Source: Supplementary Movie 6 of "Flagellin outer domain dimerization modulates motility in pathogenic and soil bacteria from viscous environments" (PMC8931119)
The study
The authors solve cryo-EM structures of flagellar filaments from several bacteria whose flagellin outer domains pair up on the filament surface, and test what these outer domains do in swimming, using mutants, motility assays and light microscopy.

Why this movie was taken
It shows enterohaemorrhagic E. coli (EHEC) O157:H7 carrying the FF mutant flagellin (N319F N323F), two substitutions designed to disrupt the contact between D4 outer domains of neighbouring subunits. Companion movies show wild-type EHEC H7 and Achromobacter filaments. Live bacteria were labelled with the amine-reactive dye Alexa Fluor 546 to make the flagellar filaments visible; rotating filaments were filmed by laser scanning confocal microscopy (40x water objective). Single greyscale channel, one panel; bright signal is the dye. 210 ms per frame, 60 frames, about 12 s in all. No clock or scale bar is visible; the original fields were 256 pixels for 83.78 µm (about 0.33 µm per pixel), so this crop would be about 26 by 27 µm if not rescaled.

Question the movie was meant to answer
What helical shapes do the rotating mutant filaments take, and does their shape change or stay the same over time?

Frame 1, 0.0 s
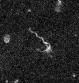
An EHEC cell swims by turning helical flagella, each driven at its base by a rotary motor through a flexible hook. The filament is a tube of thousands of flagellin subunits. Its core protofilaments can switch between two packing states, and the mix sets the helix: in E. coli and Salmonella, a left-handed normal form pushes the cell, while motor reversal or load can convert it to right-handed semi-coiled or curly forms. In H7 flagellin, outer D4 domains pair on the surface. The N319F N323F substitutions are meant to break that pairing, so the movie tests whether the filament still holds one shape under torque.

Here one long filament, or possibly a few bundled together, extends about 8.5 µm from a bright, diffuse base that is probably the cell body, its surface proteins also taking the amine dye. Shorter curved filaments leave the same base, as expected for a peritrichous cell whose flagella are not all bundled. The long filament shows regular waves about 2.7 µm apart if the crop was not rescaled. In K-12 E. coli, normal filaments measure 2.5 to 3.0 µm and curly ones 1.3 to 1.4 µm [PMC7522084], so this is a normal-type spacing, though handedness cannot be read from this projection. One frame cannot show rotation, and at 210 ms per frame individual turns would not be resolved anyway.

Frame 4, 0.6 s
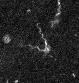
The mutant's flagella are being driven while the cell stays put, probably held by the glass. Over 0.6 s the long filament swings roughly 25° about an almost stationary base, and its wave crests shift from frame to frame, as a turning helix would show; speed and direction remain unreadable at this frame rate. Its waves persist, their spacing wandering between about 2 and 3 µm, so there is no clear polymorphic switch yet, although line-by-line scanning can distort a spinning helix.

A second wavy filament now reaches several micrometres from the base, at roughly 50° to the first, where only faint traces were seen before. Flagella grow far too slowly for this to be new assembly; it has probably swung into focus or slowed. The two filaments diverge, so the cell is not gathering them into one bundle here.

Another labelled structure, a bright wavy filament with a blurred end, extends about 5 µm into view. It may be a cell trailing its flagellum, or only the flagella of a cell lying beyond the field swinging into focus, so it is not yet evidence that the mutant filaments push a cell along.

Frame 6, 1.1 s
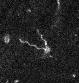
The mutant's flagella keep their waveform while the motors and surrounding fluid swing them about the hooks. The filament first seen in part at 0.6 s now lies in the focal plane for about 9 µm. It loses its sharp bend near the cell, straightens within 0.2 s, then swings about 10° toward the other long filament. Its crests shift but stay about 2.7 to 3 µm apart along its length, as expected of a normal-type helix turning rather than subunits switching to a shorter-pitched curly form. Handedness and turning rate remain unreadable.

The other long filament's outer end blurs and it appears shorter, probably by tilting out of focus. The two axes converge from roughly 50° to 40° without bundling.

The other labelled structure does not advance further: its blurred end fades while the filament near the field edge stays nearly in place, as flagella of a cell beyond the field would do on leaving focus.

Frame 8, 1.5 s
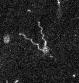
The mutant cell seems to be turning slightly on its attachment while its flagella keep their waveform. Both long filaments swing in the same sense by about 10°, mostly between 1.3 and 1.5 s, and stay about 40° apart. A shared swing points to the cell body pivoting under the net torque of its motors and carrying both hooks with it, although local flow could do the same.

The filament that had seemed to shorten is visible again for over 8 µm. Assembly could not add that much in 0.4 s, so its outer part came back into focus, as I suspected. Its waves stay about 2.2 µm apart. The other filament bends sharply near the cell again, where the flexible hook lets it yield, but farther out its waves keep almost the same spacing, about 2.7 µm, and the same height, about 0.2 µm. Conversion to curly would bring the pitch nearer 1.3 µm [PMC7522084], so neither filament shows a clear polymorphic switch, and they still do not bundle.

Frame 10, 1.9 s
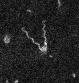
The mutant's flagella are still turning as waved helices, but the two long filaments now move partly independently. Both swing in the same sense, though not together: one moves about 8° by 1.7 s and then slows, while the other, the one that bends sharply near the cell, makes most of its roughly 13° swing afterwards. Their angle therefore opens slightly before returning to about 45°. That weakens my idea of one shared pivot. Each flexible hook probably lets its filament respond to its own motor and drag, with some pivoting of the body added.

The two filaments also differ steadily in spacing: crests lie about 2.8 µm apart on the later-swinging one and 2.2 µm on the other. Both reach about 9 µm, so neither is strongly foreshortened by tilt. A line scan compresses or stretches the travelling waves of a turning helix according to its speed and heading, so the same helix driven at two speeds could look like this; a real difference in packing cannot be excluded. Both tips now appear as small blurred loops, probably helical ends tilting or sweeping during the scan; a local curly segment cannot be excluded either. The long filaments remain unbundled.

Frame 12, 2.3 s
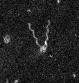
The mutant's flagella go on turning without changing helical class, and the cell seems to pivot as a whole again. Both long filaments swing in the same sense, one by about 11° and the other by about 17°, more than half of it by 2.1 s, and stay nearly 40° apart. This restores some weight to the shared pivot I doubted at 1.9 s. Torque on a loosely held body would carry both hooks together, though flow is still possible. Faint short filaments beneath the body fade, as tilting out of focus would produce.

The looped tips open out by 2.3 s, so tilt or sweep during the scan explains them better than a stable curly segment; a brief local switch remains possible. The filament with the sharp basal bend looks detached at 2.1 s but joins the body again at 2.3 s, so part of it had probably left focus rather than broken. Waves on both filaments now lie about 2.1 to 2.8 µm apart, still near normal-type, suggesting that the core can hold this form despite the D4 substitutions.

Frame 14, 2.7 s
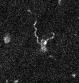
The mutant cell reorients abruptly, and the two long filaments part company. By 2.5 s one has swung about 11° toward the other, narrowing their angle from nearly 40° to roughly 30°. By 2.7 s the other seems to have swung about 30° away, opening the angle to over 50°. The labelled body changes outline too, so a tilting cell probably moved the hooks, with unequal motor torque or even a reversal adding to it.

The filament still in focus bends sharply beside the body yet keeps waves about 2.4 to 2.6 µm apart, again close to normal-type. Its partner shows only about 4 µm, beaded and hooked at the end. Foreshortening best explains this, or a different filament has come into focus as the original left it. The closely spaced beads could also mark a shorter-pitched, curly-like segment, so this is the least certain case so far for a constant waveform; one frame cannot establish a switch.

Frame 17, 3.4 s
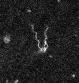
The mutant cell's reorientation reverses within about 0.2 s, and its flagella return with the same broad waves. By 2.9 s the short, beaded filament has been replaced by one swung back toward its neighbour. By 3.1 s both reach about 9 µm, and they stay roughly 25 to 30° apart through 3.4 s. This favours tilt or a change of filament in focus over a stable curly segment at 2.7 s, though a brief conversion and return remains possible. Waves are mostly 2 to 3 µm apart, still compatible with normal-type packing despite the D4 substitutions.

The returning filament may not be single. It forks into an open loop near its tip at 2.9 s, looks unusually bright in its lower half, and at 3.4 s opens into a loop beside the body. Two flagella may be loosely wrapping and separating, so my "unbundled" description may hold only between the two main axes. A single helix sweeping during the line scan could mimic this.

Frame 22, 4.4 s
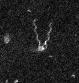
The mutant cell probably has two flagella joined near its surface into a small, loose bundle. The loop beside the body stays visible, changing shape, through the whole second: two strands leave the body separately, meet at a bright point roughly 1 to 2 µm out and continue as one filament. This weakens my alternative that a single helix was being smeared by the scan, which should not recreate the same fork each time, although a filament merely crossing its neighbour could still do so.

The cell no longer lurches. The other long filament swings about 7° by 3.8 s and the forked one follows by about 10° by 4.0 s, so their angle narrows to about 20 to 25° and returns to near 30°. Hooks yielding separately fit this better than one rigid pivot. Beyond the join, the forked filament's waves now lie about 2.6 to 3.3 µm apart, against 2.0 to 2.5 µm for the filament in that position in most frames before the lurch at 2.7 s, while its neighbour stays near 2.7 µm. If the helix itself is unchanged, the likely reason is slower turning, which would compress the scanned waves less, perhaps because two joined flagella load each other's motors. That cause is a guess, but nothing here resembles a shorter-pitched semi-coiled or curly form.

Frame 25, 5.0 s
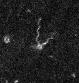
The mutant cell lurches again in the same way as at 2.7 s, while its flagella keep their broad waves. The forked filament swings outward by roughly 10 to 15° by 4.8 s and another 20° or so by 5.0 s. Its neighbour follows in the same sense by about 15°, so their angle opens to nearly 50°. The body shifts outline at the same time. A cell tipping on a loose attachment probably carries both hooks, with the joined flagella yielding further under their own torque and drag.

The swing can be followed between frames this time, so a new filament entering focus is a less likely explanation for the shortening at 2.7 s. Here too the forked filament's outer end fades, consistent with tilt.

The basal loop is sharp at 4.8 s, then gone, leaving one bright strand. The two flagella may have closed together or turned edge-on. Waves remain about 2.3 to 2.8 µm apart where measurable, so even this abrupt reorientation shows no clear polymorphic switch.

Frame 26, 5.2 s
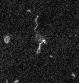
The mutant cell now appears to shift or flip rather than simply pivot, so its attachment is probably looser than I assumed. Within 0.2 s the bright body fades from its old site and the labelled structure reorganises. A compact bright spot lies about 2 µm outward, joined by a kinked strand to a dim loop about 1.5 µm on the other side of the old site. The spot may be the tipped body with a flagellum trailing behind. Alternatively, the dim loop is the body and basal fork, and the strand is the joined flagella, strongly bent. One frame cannot separate these, and motion during the line scan could distort either.

The neighbouring filament keeps only its outer 5 µm or so in focus, cut off from the body by faint blur. Tilt or movement during the scan probably explains the gap, though breakage remains possible. Its waves, about 3 to 3.5 µm apart, give no sign of shorter-pitched curly packing; the kinked strand cannot be classified.

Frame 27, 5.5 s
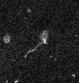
The mutant cell settles after its flip, with one long flagellum back in view and probably a new contact point with the glass. The bright spot and a short spur beside it hardly move, while a diffuse, cell-sized signal about 2 to 3 µm across appears next to them. That signal is probably the body tilted out of focus, with the spot marking its in-focus edge or crowded flagellar bases. This makes my 5.2 s alternative, with the dim loop as the body, less likely.

A filament now extends nearly 9 µm from the spot, following roughly the same side as the kinked strand. The strand has most likely swung 20 to 25° and straightened, so its bend was elastic or projected rather than a lasting change in subunit packing. The neighbouring filament has vanished, probably by leaving focus, although it could instead be the one now seen, after a swing of over 90°.

The visible flagellum's waves lie wider than before, almost 4 µm apart, but keep their height of about 0.2 µm. A helix that was really uncoiling should flatten, so the wider spacing more probably comes from scanning a turning helix at this new heading, and it shows no curly-like shortening.

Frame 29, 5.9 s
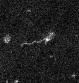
The mutant cell is still loosely held and pivots again, so "settles" in my last note was premature. Body, long flagellum and short spur all turn in the same sense: the body by roughly 40°, the flagellum by only about 17° by 5.7 s and another 10° by 5.9 s. The bright spot shifts least, about 1 µm, so the cell probably pivots near it while flexible hooks and drag let the filaments lag. The spot moves away from the trailing flagellum, as thrust would do, but the pivot alone could explain so short a shift.

The diffuse signal has sharpened into a rod about 3 µm long, supporting its identity as the body tilting into focus, with the spot at one end where flagella emerge. The spur is now a curved strand about 1.4 µm long, probably the in-focus base of another flagellum.

The long flagellum's waves close up from almost 4 to about 3.1 µm apart as it swings, at the same 9 µm reach, so the wide spacing at 5.5 s was not a lasting form. Closer kinks near the body could be tilt, scan distortion or a local shorter-pitched segment.

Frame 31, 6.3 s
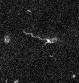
The mutant cell pivots as a nearly intact unit, its flagella carried round with the body. Body, long flagellum and short spur all turn in the same sense, by roughly 25 to 40°, while the bright spot moves only about 0.5 µm, so the attachment probably lies near this end. The body leads by 6.1 s (about 20° against the flagellum's 13°), then the flagellum catches up with about 20° more, as expected if a flexible hook and drag delay it. Net motor torque is the likely driver, though flow could contribute.

By 6.3 s the body shows a bright rim around a darker centre, as dye on the surface of an intact cell would give in optical section, firming up its identity.

The flagellum keeps its length, nearly 9 µm. Its waves are regular at 6.1 s, about 2.8 to 3 µm apart, so the close kinks at 5.9 s were probably tilt or scan distortion. The step-like bends at 6.3 s, still about 2.5 µm apart, show no clear polymorphic switch.

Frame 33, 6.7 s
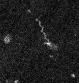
The mutant cell keeps pivoting with its flagella in tow. Body, long flagellum and short strand all turn in the same sense by roughly 40 to 45° in 0.4 s. The body again leads, turning about 27° by 6.5 s and slowing to about 12° afterwards, while the flagellum swings about 17° and then 26°. This repeats the lag seen before 6.3 s and supports a compliant hook plus drag on the filament, although the blurred body makes its angle approximate.

The bright end drifts about 1 µm, mostly away from the flagellum, as weak thrust on a loosely held cell might do. The body loses its sharp rim as its free end tilts out of focus, so it turns in depth too.

The flagellum stays nearly 9 µm long, with waves about 2.4 µm apart at 6.5 s and 2 to 2.9 µm apart at 6.7 s. The isolated tip spot is probably a helical end leaving focus. The mutant filament therefore withstands this fast swing without a clear polymorphic switch.

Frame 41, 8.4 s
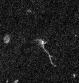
The mutant cell now pivots steadily through about half a turn, all in one sense, averaging roughly 100° per second. Body, long flagellum and short strand keep nearly the same angles to one another, so the hook lag I stressed before is no longer obvious. The flagellar end moves round an arc of about 1.2 µm radius, always heading within about 20 to 50° of directly away from the long flagellum. That is the direction its thrust would push, along a line passing about 1 µm to one side of the arc's centre. Thrust acting off-centre on a cell tethered there would therefore turn it one way, with motor torque perhaps adding; flow would less readily sustain such a turn.

The flagellum holds waves about 2.2 to 2.5 µm apart through 7.8 s, then they spread to about 3.5 µm by 8.0 s and over 5 µm by 8.4 s, so it looks nearly straight. Yet the waves keep a height of 0.2 to 0.3 µm and the reach stays near 9.2 µm, whereas real uncoiling should flatten and lengthen the filament. Scanning a turning helix from a new direction is likelier than repacking into a straighter form, though I cannot exclude that. The apparent side branch is a stationary labelled fragment that it crosses.

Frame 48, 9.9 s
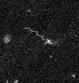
The mutant cell keeps pivoting in the same sense, its long flagellum sweeping nearly 150° in 1.5 s. The rate stays close to 100° per second, easing only slightly after 9.2 s, so the flagellum's own drive against a loose attachment still explains it better than flow. The body looks blurred and tilted, but from 8.6 s it stays roughly opposite the flagellum and turns with it. The flagellar end continues round the same arc, again moving mostly away from the filament, as off-centre thrust about a tether would carry it.

The flagellum's waves close up again without any change in its roughly 9 µm reach. They are over 5 µm apart through 8.8 s, when the filament also looks finely serrated, then about 4 µm at 9.0 to 9.2 s, 2.9 µm at 9.4 s and 2.3 µm at 9.9 s. Each spacing resembles the one seen at a similar heading a turn earlier or at the mirror heading on the way down. A spacing that follows where the filament points favours scanning of a turning helix over repacking or tilt, though a reversible switch remains possible. The labelled fragment stays behind, confirming it was never a branch.

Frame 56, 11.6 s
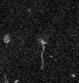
The mutant cell keeps pivoting in the same sense and now faster: its long flagellum sweeps about 240° in 1.7 s, near 140° per second against roughly 100 before. It crosses the stationary fragment again at 11.3 s, about one turn after 8.4 s. The dim body stays broadly opposite the flagellum, and their shared base traces the same circle, a little over 2 µm across. Sustained one-way turning fits a flagellum pushing off-centre about a loosening attachment, though other motors may contribute.

The flagellum's reach stays near 9 µm, but its apparent waves lengthen from about 2 µm at 10.3 s to 2.8 µm at 10.9 s and over 5 µm at 11.6 s, repeating the sequence of the previous turn heading for heading. The line scan explains this well: a helix about 3 µm in pitch and 0.2 µm in radius, its waves running outward from the cell, would look compressed when it points against the scan and stretched when it points along it. If each frame is scanned in the usual direction and fills the 210 ms, the size of the effect corresponds to at least about 55 turns per second, driven in the pushing sense. The D4-substituted filament therefore most likely keeps one normal-type shape throughout this pivot.

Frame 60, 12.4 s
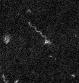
The mutant cell pivots faster still and in the same sense. Its long flagellum sweeps about 130° in 0.8 s, roughly 155° per second, with the largest step, nearly 40°, at the end. The short strand turns with it, from pointing sideways to pointing back past the opposite side of the body, while their shared base moves almost 2 µm round its circle. A flagellum pushing off-centre on a loose attachment still explains this best.

The flagellum's wide waves close up to about 3.4 µm at 12.0 s and 2.6 µm at 12.4 s, again at a reach near 9 µm. This repeats the recovery after 8.4 s, so heading relative to the scan explains the change better than repacking. A motor reversal lasting several frames should have inverted the pattern, with compressed waves where stretched ones appear, and since 5.5 s I see no such inversion.

Across the movie I saw no sustained change from a normal-type helix, so the core probably holds this form without D4 pairing. D4 contacts may matter more for forms reached on motor reversal, which this movie does not clearly capture; that is a guess.

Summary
Each flagellum of this peritrichous cell is a flagellin helix turned by a basal motor through a flexible hook. Core protofilament packing sets its shape, and the FF mutant is meant to lose D4 pairing on the surface. The cell stays loosely held, so thrust, torque and drag move its body and flagella instead of driving it away. From 0.6 to 5.0 s two long wavy filaments, each up to about 9 µm, swing partly independently. One probably contains two flagella joined near the body (3.4 to 4.8 s). The cell lurches at 2.7 and 5.0 s, then apparently flips at 5.2 s. Afterwards only one long filament stays in view, and the cell pivots one way, at about 100° per second by 8.4 s and about 155° by 12.4 s. The filament's waves look stretched near 8.4 and 11.6 s and compressed near 6.9 and 10.3 s, repeating with heading at constant reach and similar height.

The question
The movie answers largely. After 5.5 s the apparent spacing runs from 2 to over 5 µm, but almost all of that variation follows where the filament points. It fits one helix of about 3 µm pitch and 0.2 µm radius, the normal type of K-12 E. coli (2.5 to 3.0 µm; curly is 1.3 to 1.4 µm [PMC7522084]), scanned line by line while its waves run outward. This assumes an unrescaled crop and the usual scan direction. The earlier filaments, 2 to 3.3 µm apart, are compatible with the same form. I saw no sustained semi-coiled or curly form and no sign of a sustained reversal after 5.5 s. A short beaded filament at 2.7 s and kinks at 5.2 and 5.9 s were transient; brief switches there remain possible. Handedness itself is unreadable, and without a clear reversal this movie cannot show whether D4 pairing affects switching.

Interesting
First, the scan acts as a stroboscope. The heading effect implies at least about 55 turns per second after 5.5 s if each frame fills 210 ms. In the wild-type companion (Movie 5), one filament keeps waves near 2.4 µm even when pointing along the scan. It may be barely turning, or hold a different form; the authors mark an intermediate form in Movie 1. I am fairly confident of the contrast, not its cause, since it compares one filament each. Scanning the same cell at two line speeds, or high-speed camera imaging, would separate pitch from rotation.

Second, two strands leave the body separately and meet 1 to 2 µm out (3.4 to 4.8 s). The joined filament's waves are then wider, near 3 µm against about 2.3 µm before 2.7 s, as slower turning would give. Flagella lacking D4 pairing may still bundle and load each other. Confidence is moderate, since crossing filaments look alike. Fast volumetric imaging with two-dye labelling, in mutant and wild type, would test it.

Third, during the pivot the flagellar base circles at about 1.2 µm radius, moving mostly away from the long flagellum, and speeds up. Off-centre thrust about a tether fits; why it accelerates is unknown, perhaps a loosening attachment or rising motor output. Tracking in a no-flow chamber, with non-motile (ΔmotA) and smooth-swimming (ΔcheY) controls, could separate flow, thrust and reversals.

